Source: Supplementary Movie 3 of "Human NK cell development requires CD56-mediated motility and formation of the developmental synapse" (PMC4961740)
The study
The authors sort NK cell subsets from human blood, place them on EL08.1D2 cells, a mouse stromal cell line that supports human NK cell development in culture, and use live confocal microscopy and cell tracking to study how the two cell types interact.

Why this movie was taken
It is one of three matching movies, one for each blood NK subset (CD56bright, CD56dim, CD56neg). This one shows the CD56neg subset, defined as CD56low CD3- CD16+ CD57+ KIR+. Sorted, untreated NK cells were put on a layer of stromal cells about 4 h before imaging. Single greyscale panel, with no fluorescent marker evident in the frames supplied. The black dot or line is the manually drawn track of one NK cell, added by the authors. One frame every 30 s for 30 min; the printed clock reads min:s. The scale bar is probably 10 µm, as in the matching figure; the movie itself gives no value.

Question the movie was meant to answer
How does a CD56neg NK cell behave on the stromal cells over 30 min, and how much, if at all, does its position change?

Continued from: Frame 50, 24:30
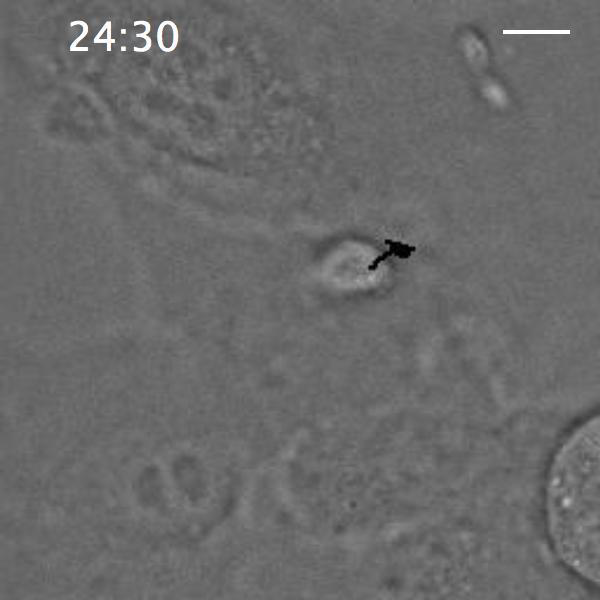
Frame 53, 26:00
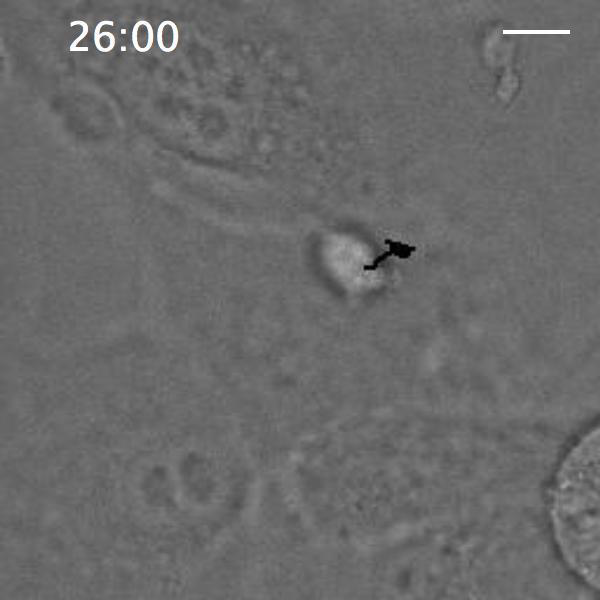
The NK cell swings its cytoplasm away from a thin flap, tries a new front and then gathers itself back at the same site. By 25:00 the thick body has balled up to about 7–8 µm and shifted some 4 µm, leaving a faint, ragged flap on the side that protruded at 23:00. That site was not simply a failed probe, since it spreads again, and a granular fringe there lasts to 26:00; it may be a weak, reusable adhesion. By 25:30 the body is triangular, with a knobbed process some 4 µm long toward the upper stromal cell. By 26:00 that process is gone and the cell is an oval about 11 by 8 µm.

Myosin II tension probably undid each actin-driven extension. The centre returns within about 1 µm of its start, similar to stromal drift, while the track gains only about 1 µm.

The large granular cell shows a round, 3 µm bulge at 25:00 that shrinks and disappears, probably a membrane bleb, though a passing particle is possible.

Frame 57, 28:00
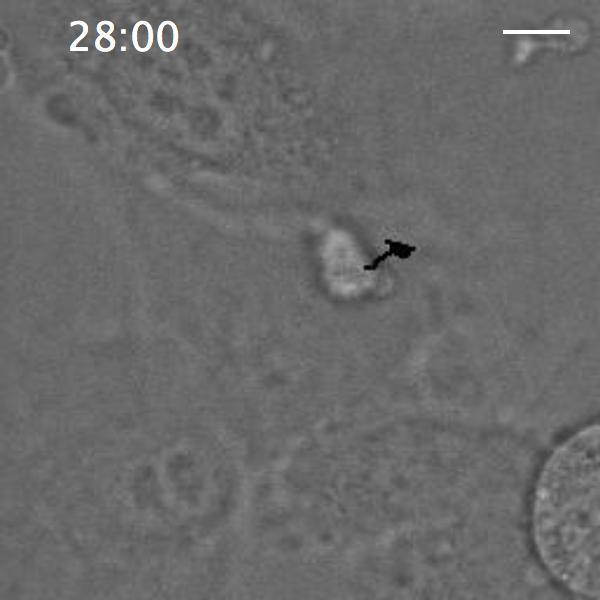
The NK cell pulls against an anchored flap, stretches, then draws back and re-aims toward the upper stromal cell without leaving its site. It rounds to about 9 µm by 26:30. By 27:00 the thick body has shifted some 3 µm away, leaving a thin, granular process with a knobbed tip, and the cell is nearly 15 µm long, as it still is at 27:30. By 28:00 it has shortened into an upright wedge about 11 µm tall, narrowing toward the stromal ridge, with only a small lobe left of the process.

That tip stays within about 1–2 µm throughout, no more than stromal drift, which strengthens the case for a lasting adhesion and argues against calling it only weak. Actin probably pushes the free end out while myosin II draws the body back to the tip. The body's centre ends about 1–2 µm from its start, and the track does not lengthen.

The large granular cell's edge advances roughly 3 µm, about twice as far as the lower stromal nucleoli, so it is also moving or spreading by itself. The distant pair swings by about a quarter turn, consistent with linked lobes tumbling.

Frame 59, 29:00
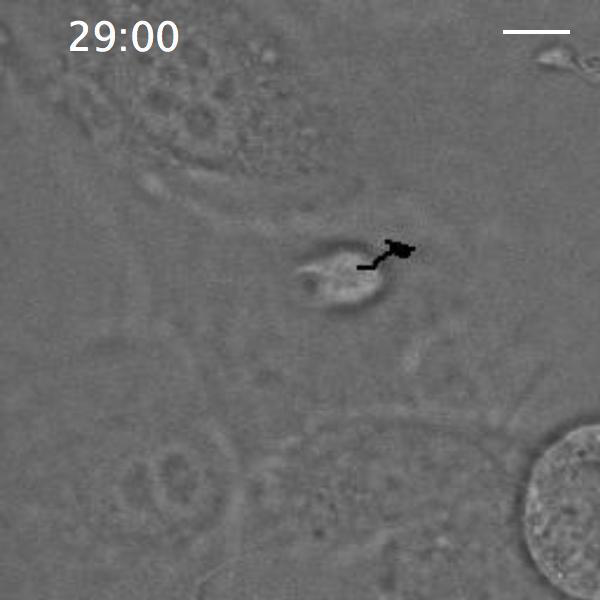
The NK cell abandons its reach toward the upper stromal cell within 30 s, so that aim at 28:00 was another brief probe. By 28:30 the wedge has drawn in about 3 µm and the body is a ball about 9 µm across, with the old process's lobe nearly absorbed. By 29:00 the cell is an oval of about 13 by 8 µm, with a thin, forked margin extending away from the old anchor.

Actin has probably built two competing tips there. The dark, 2–3 µm spot between them could be a gap, a thin patch or a vacuole. The new margin advances about 3.5 µm, while the stromal nucleoli and large granular cell drift about 1 µm the same way. The anchored side withdraws only about 1.5 µm as its lobe vanishes, so most of the gain is stretching, and retained adhesion there remains plausible. The track's new 1 µm segment is no larger than the drift, so it does not show crawling.

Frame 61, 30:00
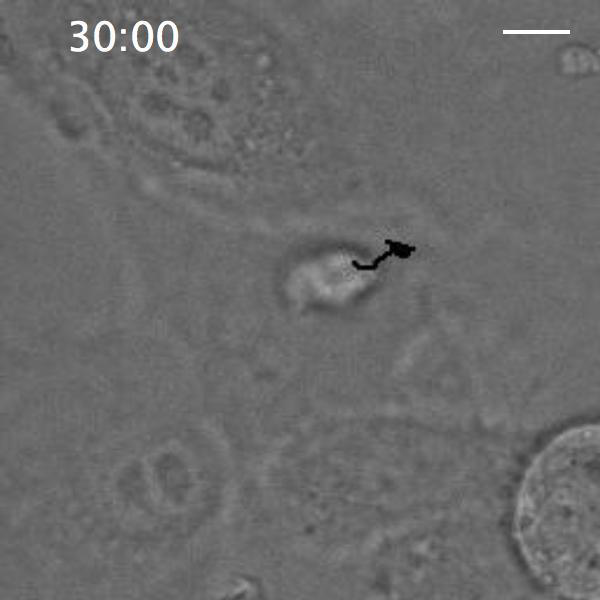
The NK cell takes back its forked margin and then pushes out again on the same side, ending the movie still reshaping at its site. By 29:30 both tips and the dark spot between them are gone and the body is a compact, angular shape about 9–10 µm across. Loss of the spot together with the fork favours a gap between two tips over a vacuole. By 30:00 the cell is a tilted oval about 13 µm long, with a blunt new lobe and a small spur at its lower edge, probably actin regrowing where myosin II had just cleared a front.

The body's centre shifts about 2 µm, while the lower stromal nucleoli and large granular cell drift about 1–1.5 µm the same way, so active movement is small. The track ends only some 7–8 µm from its dense cluster, and part of that is drift. Most of this cell's lasting travel over the stroma, about 10 µm, came in one slow bout between 16:00 and 21:00; since then probing and recoil have left it within about 2 µm of the same place. That fits a living, adherent cell that crawls briefly and is otherwise held. One cell cannot show whether this is typical of the subset.

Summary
A lymphocyte crawls when actin-driven protrusions gain grip and myosin II brings up the rear. This mature NK cell keeps its shape machinery active but turns it into lasting travel only once. It repeatedly rounds up and re-extends (01:30–05:00), then recoils onto its anchored end, about 6 µm over the stroma (05:30–08:00). It tries and withdraws lobes until 16:00, which brings it most of the way back. From 16:00 to 21:00 it moves about 10 µm over the stroma in one direction, fastest up to the whole-body step seen at 18:30. It then stays within a few µm while probing goes on. A flap re-forms on one side, and its tip stays put as the body pulls away and returns (26:30–28:00). Forked and blunt fronts end the movie (29:00–30:00). Actin, myosin and adhesions are unlabelled, so these roles are inferred.

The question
The movie answers this partly. It clearly shows a living, attached cell that changes shape almost every 30 s and stays among the same stromal neighbours. In the field, the drawn track ends about 6 µm from its origin and the body about 9 µm (00:00 against 30:00), roughly one cell length or less. Measured against the two neighbouring stromal nuclei, which moved differently, the change is about 11–16 µm, or 0.4–0.5 µm/min on average. Most of it comes from the 16:00–21:00 bout at about 2 µm/min, much of which the track misses. In other work, activated human T cells crawl on ICAM-1 at about 5 µm/min, and 1.5 µm/min was the lower limit for counting a cell as motile (PMC3428288). So this cell crawls slowly and briefly and is otherwise held in place. On the same assumed scale, the track in the matching CD56bright movie ends about 28 µm from its start, and the CD56dim track covers over 70 µm in 4.5 min, neither corrected for drift. Moving stroma, the presumed scale and a single cell prevent a firm value for the subset.

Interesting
1. The NK cell seems to reuse one adhesion. A flap forms on the same side at 23:00 and 25:00 and is stretched from 26:30 to 28:00. Whenever it can be seen, its tip lies within about 1–1.5 µm of the same place on the stroma. This could be a tether limiting travel after the crawling bout. Confidence: moderate to high for the fixed site, moderate for adhesion. Test: interference reflection imaging with labelled actin, plus integrin blocking.

2. The stroma may itself change the NK cell's position. From 00:00 to 08:00 the upper and lower nuclei shift about 8 and 11 µm along diverging paths, so stage drift alone is insufficient. The NK cell may be partly carried, or slip over moving stroma. From 16:00 to 21:00 the two nuclei move together, so the bout of crawling does not depend on which is used. Confidence: high for relative stromal movement, low for its effect. Test: fixed beads, labelled stromal membranes and stromal myosin inhibition.

3. A large, rounded granular cell advances about 7 µm between 18:30 and 30:00, some 3 µm more than the lower nucleoli. It could be a stromal cell in mitosis or detaching. Confidence: low. Test: a histone reporter and a death dye, with and without NK cells.

